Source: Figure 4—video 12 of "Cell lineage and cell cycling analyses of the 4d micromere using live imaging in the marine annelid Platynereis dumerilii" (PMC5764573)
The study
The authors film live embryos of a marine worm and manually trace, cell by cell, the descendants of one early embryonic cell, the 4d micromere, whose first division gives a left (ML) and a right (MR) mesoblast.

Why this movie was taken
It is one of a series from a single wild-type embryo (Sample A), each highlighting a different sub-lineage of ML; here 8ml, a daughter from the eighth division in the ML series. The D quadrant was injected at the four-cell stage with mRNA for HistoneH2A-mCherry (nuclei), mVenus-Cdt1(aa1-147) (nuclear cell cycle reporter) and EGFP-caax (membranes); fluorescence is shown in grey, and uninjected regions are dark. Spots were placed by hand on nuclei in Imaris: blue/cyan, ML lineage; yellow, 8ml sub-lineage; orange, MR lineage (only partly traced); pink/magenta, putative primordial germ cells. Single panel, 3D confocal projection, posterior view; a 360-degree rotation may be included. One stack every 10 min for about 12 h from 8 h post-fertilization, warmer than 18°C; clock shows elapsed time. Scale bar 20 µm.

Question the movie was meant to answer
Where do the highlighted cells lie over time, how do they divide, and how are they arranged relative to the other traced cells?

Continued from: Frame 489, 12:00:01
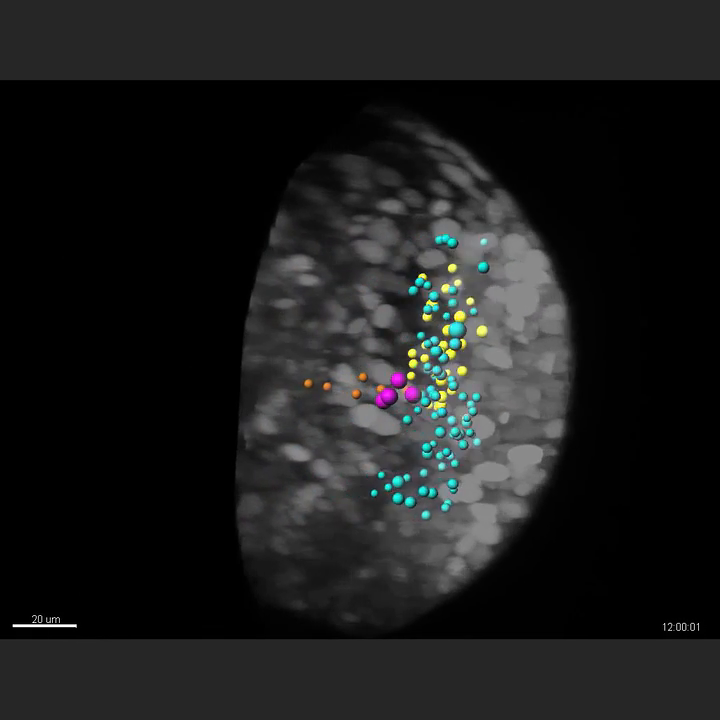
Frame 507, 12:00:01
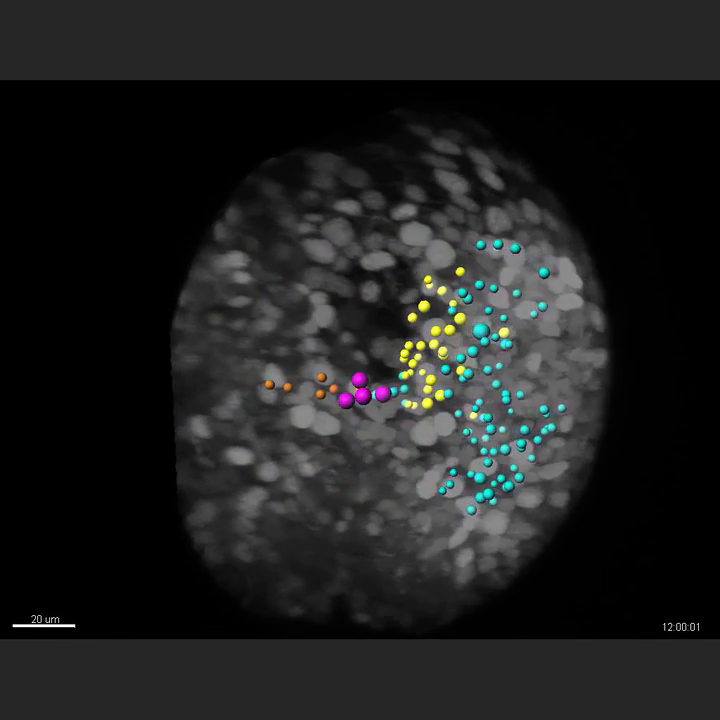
The embryo is still at 12:00:01, so no cell divides or moves, but the turn toward an oblique anterior view spreads the left mesoderm out again. Older ML progeny sweep outward past an almost stationary 8ml column, leaving 8ml on the midline side and the rest of ML lateral. This clean separation confirms that their earlier mixing was projection, and the edge-on strip reopening into a broad field supports a thin, curved sheet.

The 8ml clone curves along a dark central region, probably unlabelled yolky endoderm. A short chain of ML nuclei bridges its lower end and the four germ cells, so the left lineage probably reaches the midline there. MR nuclei continue outward on the opposite side, still few because of partial tracing.

I earlier counted two 8ml outliers; a third, small nucleus now appears among the lower ML cells, so the clone is mostly cohesive with a few cells dispersed.

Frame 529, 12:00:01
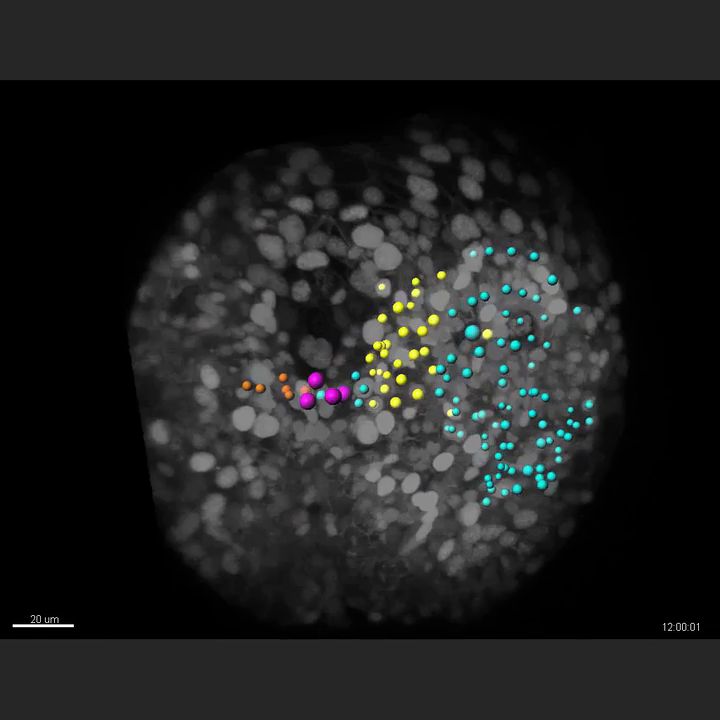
The embryo is still at 12:00:01, so no cell divides or moves, but the turn toward a more anterior view separates the lineages in depth. Older lateral ML progeny sweep outward, while the 8ml column shifts the opposite way and the germ cells shift farther still. This fits a left mesodermal sheet that curves from the deep, posterior midline, past 8ml, toward the viewer on the flank.

Among the germ cells, one ML nucleus passes behind and re-emerges beside a different one. At least one ML descendant therefore lies on their far side, so left mesoderm reaches right up to the germ cells. A pale MR nucleus makes a similar passage. MR nuclei near the midline shift more than the outer ones, supporting a right-side row running forward and outward.

The two lower 8ml outliers move nearly in step with the column, so I probably overstated their dispersal: they lie at its depth and overlap other ML cells mainly in projection.

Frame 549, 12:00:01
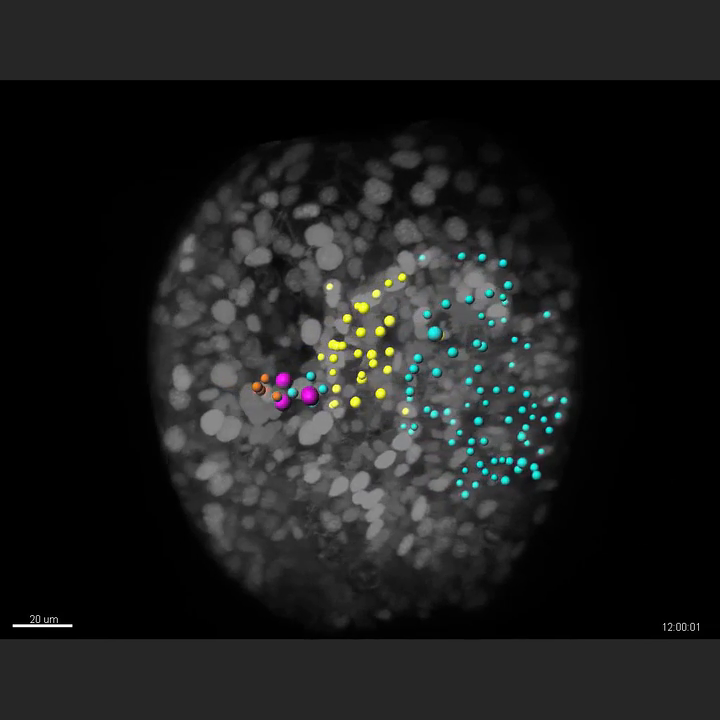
The embryo remains at 12:00:01, so no cell divides or moves, but the turning anterior view separates tissue layers in depth. The large unmarked nuclei bordering 8ml shift fastest, the 8ml column less, and the germ cells less again. Posterior ectoderm is therefore probably outermost with 8ml inside it. The germ cells' small shift in this oblique view comes mainly from their place near the midline; from the straight anterior view they lay at about the same front-to-back level as the column, not clearly forward of it.

A clear gap opens between 8ml and the inner edge of the remaining ML band, so that edge probably lies slightly forward of the column. The lower 8ml outlier stays aligned with the ML edge. The upper one slips behind the largest ML nucleus, confirming from the inside that it is nearer the embryo's surface.

The ML nuclei bridging to the germ cells shift with the column and crowd in behind them. Marked MR nuclei bunch together because their row, running forward and outward, is now seen nearly end-on. Three germ cells are distinguishable; the fourth is probably hidden by overlap.

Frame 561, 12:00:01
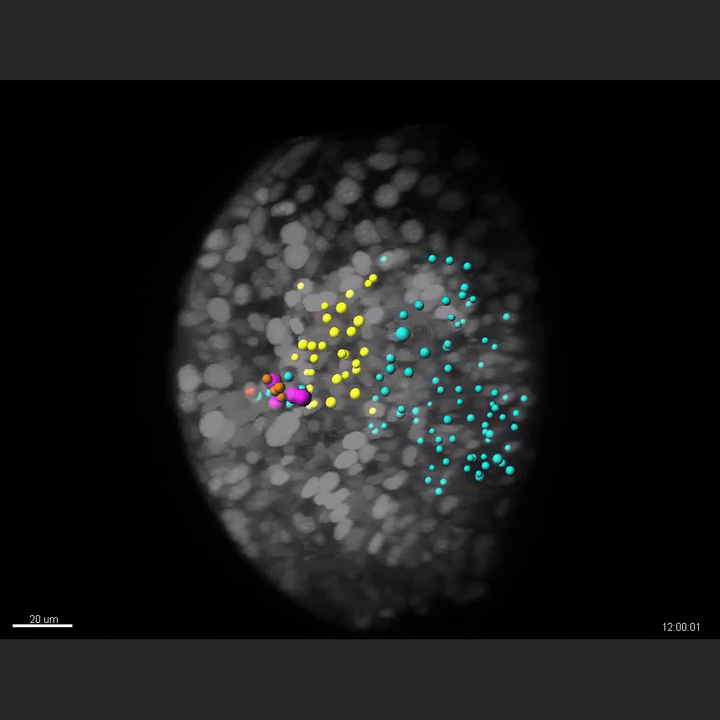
The embryo stays at 12:00:01, so no cell divides or moves, but the turn from the anterior toward the right flank carries the left mesoderm to the far side. Lateral ML nuclei, which earlier swept outward, now shift back inward faster than most of the 8ml column. This fits a sheet wrapping around the left flank, now seen through the embryo.

The band's upper inner edge moves almost in step with 8ml, so the two probably lie at similar depth here.

Several MR nuclei shift the opposite way and pass in front of the germ cells, while one pale MR nucleus drifts behind. This supports an MR row running forward on the right.

The fourth germ cell emerges beside the one that hid it, so all four remain. ML nuclei bridging to 8ml slide behind them, some appearing among MR cells only in projection.

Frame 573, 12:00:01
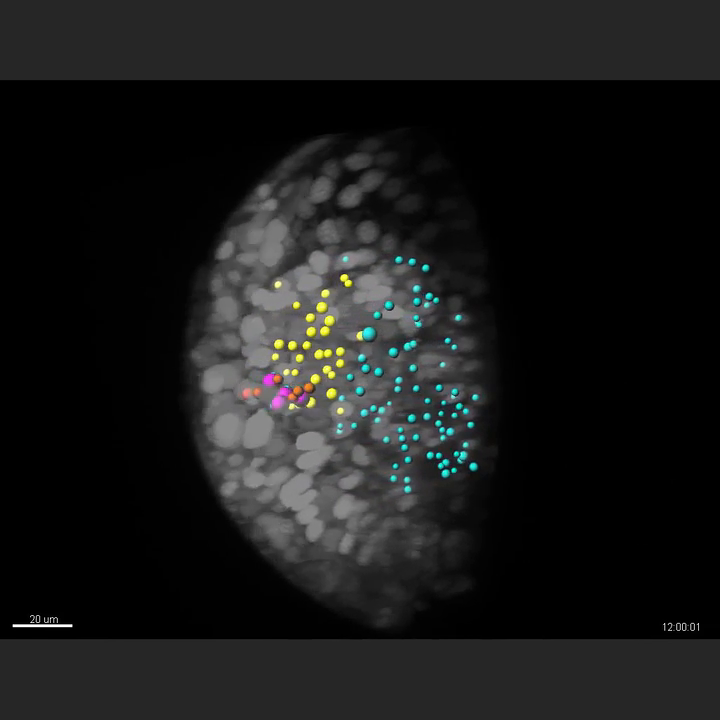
The embryo stays at 12:00:01, so no cell divides or moves, but the turn toward the right flank separates the left and right lineages in depth. Lateral ML nuclei sweep back toward the midline fastest, the band's inner edge less, and most of the 8ml column least, again fitting a left sheet curving around the far flank. The gap beside 8ml narrows slightly, so the "almost in step" in my last note was too strong.

Most marked MR nuclei shift the opposite way, and two or three cross in front of a germ cell that hardly moves. The germ cells therefore lie near the midline, between the left mesoderm and the MR row. Six MR nuclei can now be told apart because a pale overlapping pair has opened. ML nuclei bridging to 8ml are mostly hidden behind the germ cells.

The upper 8ml outlier reappears beside the largest ML nucleus after overtaking it, consistent with lying closer to the left surface.

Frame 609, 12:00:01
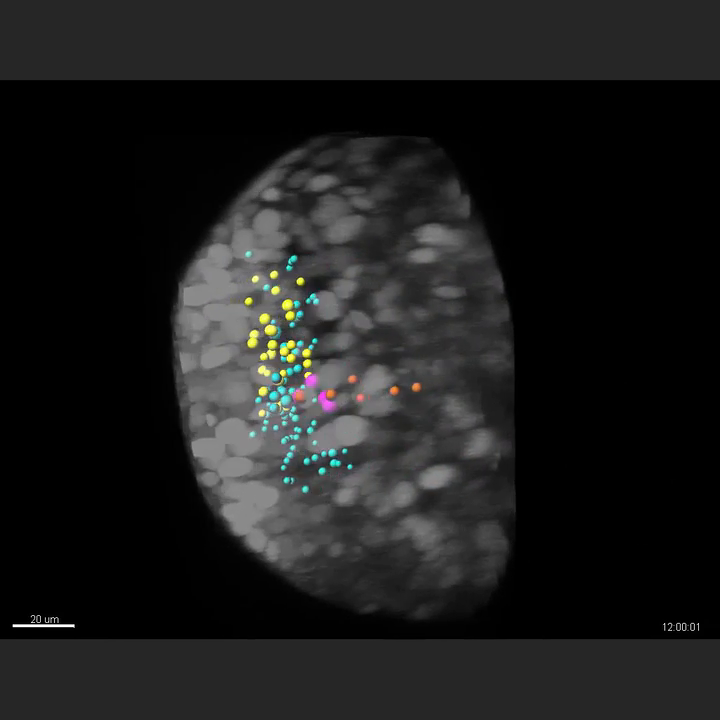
[clock 12:00:01] The embryo is still at 12:00:01, so no cell divides or moves, but the turn onto the right flank shows the lineages front to back from the opposite side. The left mesoderm collapses from a broad field into a narrow strip mostly overlapping 8ml, again fitting a thin, curved sheet seen nearly edge-on. The mixing with 8ml is projection, not interleaving.

Most MR nuclei now extend forward from the germ cells in a loose row, while at least one stays at the posterior end. This is the clearest support so far for a right-side mesodermal row running forward, still sparse because it was only partly traced.

The bridging ML nuclei reappear on the germ cells' posterior side and pass in front of 8ml's lower end. They therefore probably lie closer to the midline than 8ml, just behind the germ cells. Two germ cells are clear, a third is partly covered by a pale MR nucleus, and the fourth is probably hidden.

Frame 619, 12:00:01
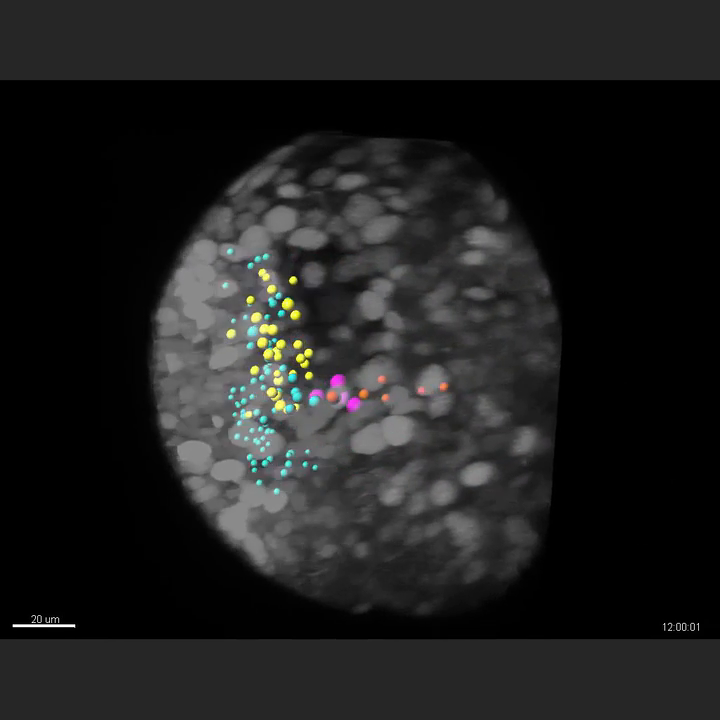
[clock 12:00:01] The embryo is still at 12:00:01, so no cell divides or moves, but the turn past the right flank back toward the posterior separates the left and right lineages again. Older ML nuclei that lay on 8ml's forward side slide behind the almost stationary column and emerge beyond it, so they lie farther out on the left flank. The narrow strip reopens below, again fitting a thin, curved sheet.

The bridging ML nuclei shift the opposite way, nearly in step with the germ cells, and one now sits right beside them. This supports my placing them near the midline. Six MR nuclei shift as far or farther, and the most posterior one uncovers the germ cell behind it, placing MR on the right. All four germ cells are distinguishable.

The largest ML nucleus emerges from behind 8ml, with the upper 8ml outlier beyond it, consistent with that outlier lying nearer the left surface.

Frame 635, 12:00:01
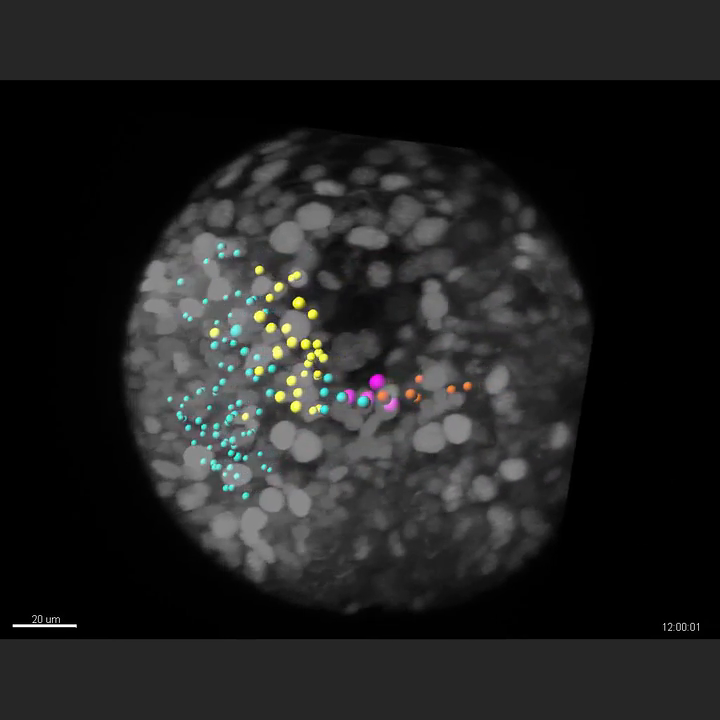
The embryo is still at 12:00:01, so no cell divides or moves, but the turn back toward the posterior restores the clear separation of its lineages. Older lateral ML nuclei sweep outward while the 8ml column shifts slightly toward the midline, so the narrow strip reopens into a broad field. This again fits a thin sheet curving forward around the left flank, with 8ml along its posterior, midline edge beside the unlabelled central region.

The bridging ML nuclei shift somewhat more than the germ cells, and one crosses in front of a germ cell. They therefore lie slightly more posterior, which refines the "nearly in step" in my last note. MR nuclei beside the germ cells shift farther than the outermost pair, again fitting a row running forward on the right. All four germ cells remain distinguishable, some overlapped.

The upper 8ml outlier keeps pace with the largest ML nucleus and stays lateral to it, so the two probably differ little in front-to-back position. The lower one shifts less than the lateral ML nuclei around it, suggesting partial overlap in projection.

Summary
The left mesoblast, ML, works like a stem cell, and its divisions build the left trunk mesoderm. ML starts as one large nucleus beside four putative germ cells and adds five descendants, 3ml to 7ml, by 2:22. Several of these then divide too. At 3:13 ML splits unequally: 8ml takes the large nucleus in ML's former place, and 8ML is the small cell left beside the germ cells. 8ml enters mitosis by 3:52 and has divided unequally by 4:07. Its clone grows to 5 nuclei at 5:23, 8 at 6:42, about 17 at 8:52 and 29 at 11:20, then stays near 29 to 12:00. 8ML stays single until 6:42 and has only five descendants at the end. Large 8ml parents yielding small daughters stand out until about 10:00, after which nuclear sizes look more even. From about 10:10 the clone stretches into a column, while the rest of ML reaches roughly 80 nuclei. None of the four germ cells visibly divides. The rotation at 12:00:01 shows a probably thin, curved left mesodermal sheet inside a likely ectodermal cover.

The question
Mostly answered for position, partly for division. The 8ml clone lies between the lateral ML band and the midline, with the 8ML progeny linking its lower end to the germ cells. By 8:52 it is a compact group, and by 12:00:01 it is a column. The flank views place it posterior to older ML progeny, and the oblique anterior view separates the two cleanly, so their mixing in edge-on views is projection. A few 8ml nuclei lie among or over ML cells. Frames from 3:13 to 6:20 show unequal divisions, and a more equal one is likely shortly before 4:54. Later parentage is unclear, because spots overlap and no tracks are drawn. Right-side comparison is limited by partial MR tracing.

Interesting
1. Sister cells differ sharply: by 12:00 8ml has about 29 descendants and 8ML five. 8ML's first division, at roughly 14.7 h post-fertilization, falls close to the time when the posterior mesodermal growth zone first labels for DNA synthesis in other embryos, 14 h onward (PMC3348064), so 8ML may found that zone; this link is a guess. Test: follow 8ML into the larva with a photoconvertible label and stain for Vasa.

2. The 8ml clone's doubling time lengthens from under an hour to roughly two, then over three, as dominant large nuclei disappear. Its parents may be exhausting their size and leaving stem-like division. Moderately sure, since spot size is only a rough guide. Test: segment membranes for cell volumes and measure Cdt1 in its own channel, cell by cell.

3. The column lengthens from about 10:10, reaching about 43 µm by 11:20, and one 8ml nucleus slides past the largest ML nucleus between 11:20 and 11:52. This suggests cell rearrangement, perhaps convergent extension. Low to moderate confidence; division and stretching by surrounding tissue could also contribute. Test: track neighbour exchanges in 3D, then block division or perturb myosin or planar polarity.

4. The four germ cells start as two near each mesoblast and gather at the midline beside 8ML's progeny. Gathering is clear, its cause is not: they could be carried passively, migrate or be held by those cells. Test: image membrane protrusions, or ablate 8ML and see whether the germ cells still gather.

